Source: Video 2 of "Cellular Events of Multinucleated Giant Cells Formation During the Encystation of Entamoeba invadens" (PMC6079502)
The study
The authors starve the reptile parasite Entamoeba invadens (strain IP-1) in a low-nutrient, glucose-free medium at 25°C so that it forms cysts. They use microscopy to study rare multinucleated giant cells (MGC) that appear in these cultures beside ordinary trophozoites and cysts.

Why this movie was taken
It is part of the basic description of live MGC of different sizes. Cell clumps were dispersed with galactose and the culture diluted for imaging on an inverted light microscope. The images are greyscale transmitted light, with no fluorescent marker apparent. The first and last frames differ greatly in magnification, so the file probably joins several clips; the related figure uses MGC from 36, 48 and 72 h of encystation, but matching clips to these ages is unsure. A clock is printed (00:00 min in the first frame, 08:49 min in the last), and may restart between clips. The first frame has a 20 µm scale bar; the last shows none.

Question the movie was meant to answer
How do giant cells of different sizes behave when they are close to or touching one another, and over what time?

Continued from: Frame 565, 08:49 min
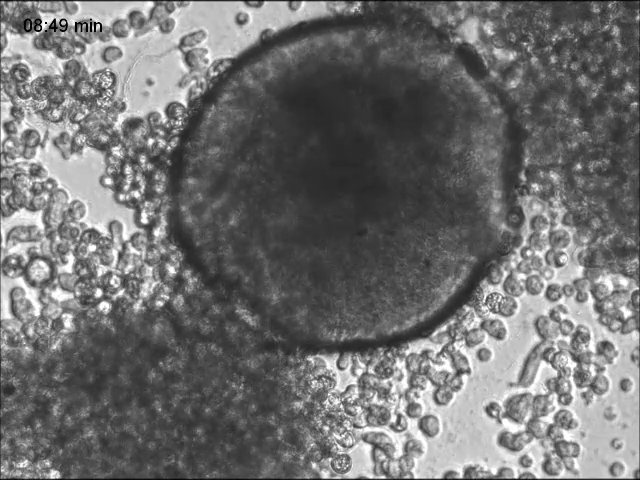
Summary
Starved *Entamoeba invadens* giants behave as tense, active cells that adhere, wait, then coalesce. In the first clip, giants of about 32 and 19 µm, already touching at 00:00, fuse at 00:24 within about half a second. The product polarises and crawls by 00:49. In the second, giants of about 75 and 69 µm, spanned by a small amoeba, snap together at 00:16, adhere and pivot together, then open into each other between 01:49 and 01:50. The smaller empties into the larger by 02:18, giving a near-sphere of about 90 µm. In the third, much larger giants (roughly 250 and 160 µm, scaled from neighbouring cells) touch between 00:24 and 00:46. They slide, partly peel apart and round up before fusing between 08:07 and 08:11, and are nearly spherical by 08:49. Adhesion probably holds the membranes together until a pore forms; cortical tension then widens it and rounds the product. Small amoebae crawl over and cling to the giants, but none visibly fuses.

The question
The movie answers this clearly for three pairs: touching giants adhere and then fuse completely. Separate borders at 00:00 in the first clip, 00:38 in the second and 04:31 in the third become single outlines by 00:26, 02:18 and 08:49. Contact before fusion lasts at least 23 seconds, just over 90 seconds and more than seven minutes. Opening takes a second or less in the two smaller pairs and two to four seconds in the largest, while transfer and rounding take about half a minute in the two larger pairs. It answers only partly how size matters: waiting lengthens with size here, but there is one pair per size range, the first contact was not filmed and culture conditions may differ. Pairs that never fuse may have gone unfilmed, and nuclei cannot be counted.

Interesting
1. Fusion has a long, variable wait and a sudden opening; the third pair fused after its contact had shrunk. Pore formation may be limiting, and tension may favour it. I am confident of the timing but not the cause. Image membrane and cytoplasmic dyes at high speed, and alter tension with myosin or actin inhibitors or osmotic shifts.

2. In the second pair, the smaller giant emptied into the larger, whereas in the first the smaller end broadened as the cell became an ellipsoid. Higher pressure in the more curved cell could drive emptying, as could contraction. I am fairly sure of the direction, unsure of the force. Label one partner's cytoplasm, measure cortical tension by micropipette, and track membrane to see where surplus surface goes.

3. Giants fused with giants, while attached amoebae kept their outlines. In Movie S3, too, a giant touches small amoebae over about 68 minutes without clear growth. Yet giants are thought to arise by fusion of trophozoites (PMC7379229), so amoebae may lose, or giants gain, a fusion-competent surface. Confidence is moderate, because few contacts were followed and cells overlap. Mix differently labelled giants and amoebae, score content mixing over hours, and compare surface proteins or candidate fusogens.

